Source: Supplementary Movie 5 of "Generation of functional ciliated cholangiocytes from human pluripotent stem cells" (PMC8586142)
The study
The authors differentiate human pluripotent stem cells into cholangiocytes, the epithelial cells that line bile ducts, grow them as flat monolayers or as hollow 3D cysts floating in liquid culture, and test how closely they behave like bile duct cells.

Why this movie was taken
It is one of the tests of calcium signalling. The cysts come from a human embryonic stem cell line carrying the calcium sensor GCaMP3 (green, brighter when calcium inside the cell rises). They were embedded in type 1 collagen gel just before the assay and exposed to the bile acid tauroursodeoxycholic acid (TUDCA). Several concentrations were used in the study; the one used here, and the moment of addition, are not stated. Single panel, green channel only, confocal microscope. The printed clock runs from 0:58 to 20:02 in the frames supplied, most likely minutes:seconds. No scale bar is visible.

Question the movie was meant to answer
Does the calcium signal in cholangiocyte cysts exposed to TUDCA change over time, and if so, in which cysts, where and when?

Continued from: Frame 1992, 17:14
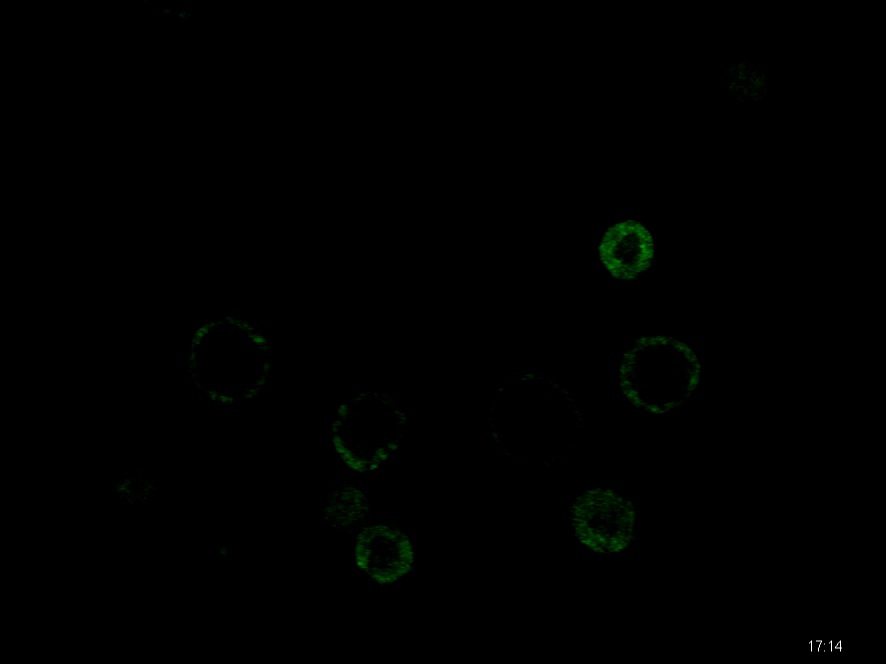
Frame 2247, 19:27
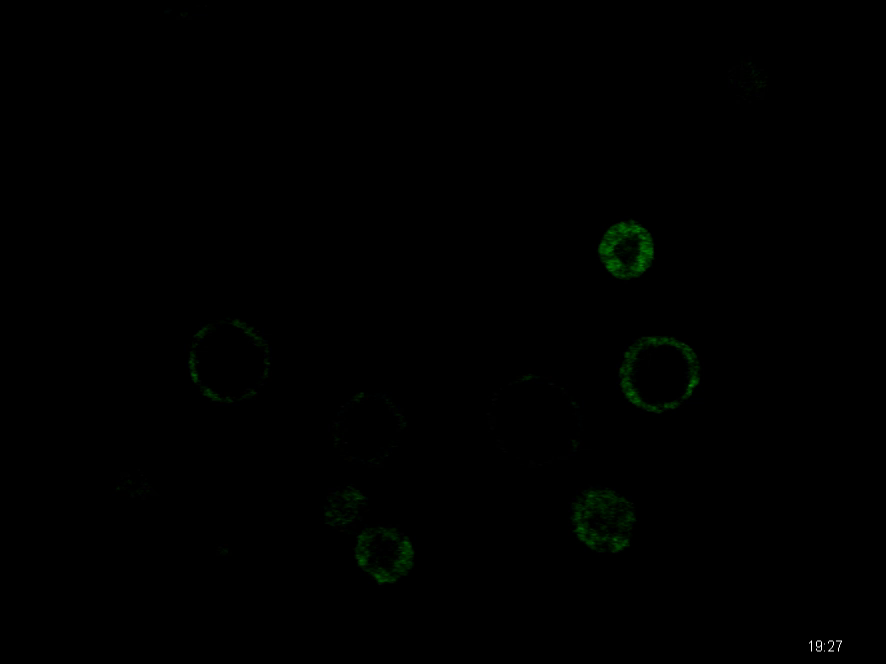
The calcium release in the cyst above the touching pair now travels on around its wall. The bottom and outer-side cholangiocytes bright at 17:14 are followed by the top and outer side at about 17:20 and by the side facing the central cyst by 17:28. By 17:35 GCaMP3 marks mainly the top and that facing side, with some signal left at the lower edge. Nearly every sector lights in turn, so this wave recruits most of the ring, unlike the earlier partial ones. By 17:58 it has been cleared.

The cyst then shows only faint spots through 19:27, although its bottom had fired about every minute. Wider recruitment may have left more cells with inactivated IP3 receptors or depleted stores.

The central cyst does not answer the active wall facing it. It does fire on its own at about 18:55: a small group low in its wall lights, and a weaker signal moves sideways along the bottom over some 15 seconds, as it did at 6:18 and 9:54. Its cells have therefore recovered from their 14:20 wave, so refractoriness is a weaker explanation for silence and routine ATP relay between these two cysts is doubtful. The far cyst keeps shifting patches. The small cysts stay fairly steady, and the cyst beside the upper small one slowly gains signal.

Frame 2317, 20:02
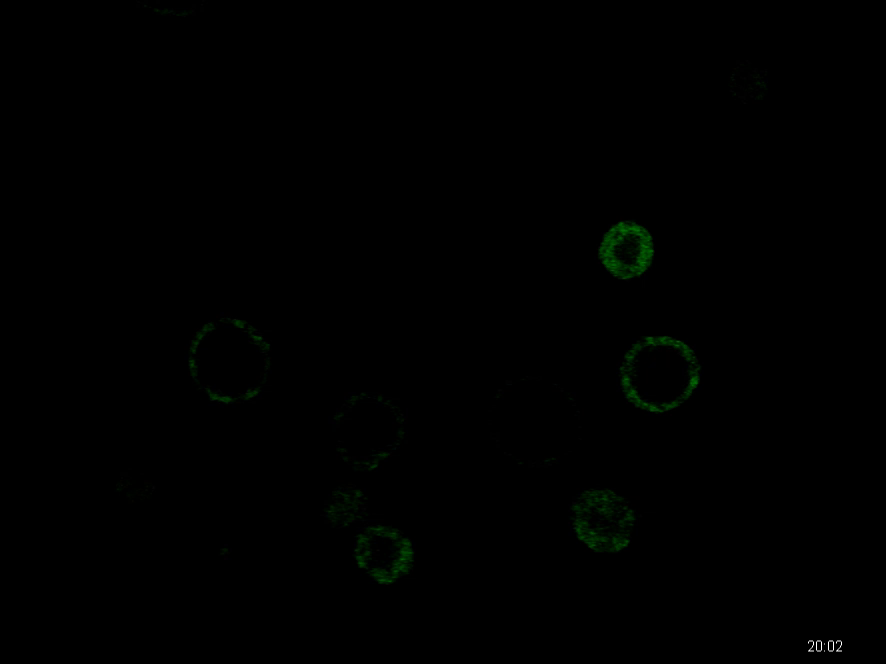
Calcium again passes along a short stretch of the central cyst. GCaMP3 marks the upper wall facing the cyst beside the upper small one from 19:31, shifts toward the top by 19:43, and leaves a spot beyond the top by 19:50. By 20:02 the ring is almost silent. The neighbour is active too: its wall facing the central cyst starts to brighten at about 19:15 to 19:25 and peaks at 19:37, at roughly twice its level at 19:10. As at 14:07 to 14:11, the facing walls respond together, with the neighbour a few seconds ahead. ATP released between them is again plausible, but two such pairs do not exclude coincidence, since both walls fire often.

The cyst above the touching pair also resumes. Weak bottom signals at 19:37 become an arc on the lower side facing the central cyst by 19:56, partly fading by 20:02, as expected if IP3 receptors or stores are recovering after its wide wave.

The small cysts change little and remain above their level before 0:34. The recording thus shows a response that begins after half a minute of quiet, lasts in most cysts, and carries recurrent local waves. That timing supports TUDCA as the trigger, but without a marked addition or a vehicle control it does not prove it.

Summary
Cholangiocytes form the walls of these hollow cysts and release and clear calcium, reported by GCaMP3. IP3-driven release, gap junctions and released ATP are the likely machinery, known from other work [PMC6321159] and not tested here. All cysts are dim and steady for about half a minute. At 0:34 calcium rises in two small cysts, from their lower walls upward. Their neighbours follow at 0:44 and 0:48, two large thin-walled cysts from about 1:10 and 1:30, and the uppermost cysts from 2:20 to 3:10, after a weak early response in one. Brief arcs and waves then recur: half of the large cyst beside the upper small one (8:18 to 8:40) and its facing arc (14:02 to 14:07), a partial wave in the central cyst (14:11 to 14:36), one in the far cyst (16:32 to 17:14), and a wider one above the touching pair (17:10 to 17:58).

Most cysts keep a lasting rise. The upper small cyst and its large neighbour climb slowly and the far cyst more weakly; the early responders decline but end above their starting level. The central cyst and the one above the touching pair largely return to baseline between events. No cyst visibly swells.

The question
Yes, the calcium signal changes over time, and differently in each cyst. The first change comes at 0:34 in the brightest and lower touching cysts (compare 0:25, 0:37 and 0:58). Lower walls and lower cysts generally respond first, as if TUDCA spread through the gel from that side, although the order could also reflect differing sensitivity. Fast later changes are clearest in the thin-walled cysts, at 8:27, 14:07, 14:20, 16:49 and 17:20; the upper small cyst also surges, to its peak at 15:51. Cysts that stay constant while others rise argue against a change in illumination, and opposite late trends argue against uniform bleaching; a drifting optical section could contribute to the slow ones, especially in the brightest cyst, whose lumen gradually fills.

TUDCA as the cause is likely but not proven. The baseline is short, the addition is not marked and there is no vehicle control. In the companion ATP recording, cysts are also quiet for about 34 seconds, then brighten together and largely recover within half a minute. The response here is staggered and mostly longer lasting.

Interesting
First, waves often stop before completing the ring, and some groups fire repeatedly, such as the bottom of the cyst above the touching pair (6:16, 10:06, 15:14, 16:05, 17:14). This could mean local pacemaker cells and uneven coupling. I am fairly confident of the pattern, not the cause. Faster volumetric imaging with gap-junction blockers, apyrase or purinergic antagonists would test it; in mouse cholangiocytes, waves between cells rely largely on released ATP acting on P2X4 [PMC8548913].

Second, small, thick-walled cysts tend to hold raised calcium, while two large, thin-walled ones mainly show separate brief waves. Wall stretch, maturity or primary cilia could matter, or very dim walls may hide a low plateau. Confidence is low to moderate, with few cysts. Inflating or deflating cysts, staining for maturity markers and using a ratiometric sensor would help.

Third, the facing walls of the central cyst and its large neighbour twice fired within seconds, the neighbour first (14:03 and 14:11; about 19:24 and 19:31). ATP relay through the gel is possible, but another active neighbour, at 17:28, drew no answer, so chance remains open. Stimulating one cyst by ATP uncaging, with and without apyrase in the gel, would decide.

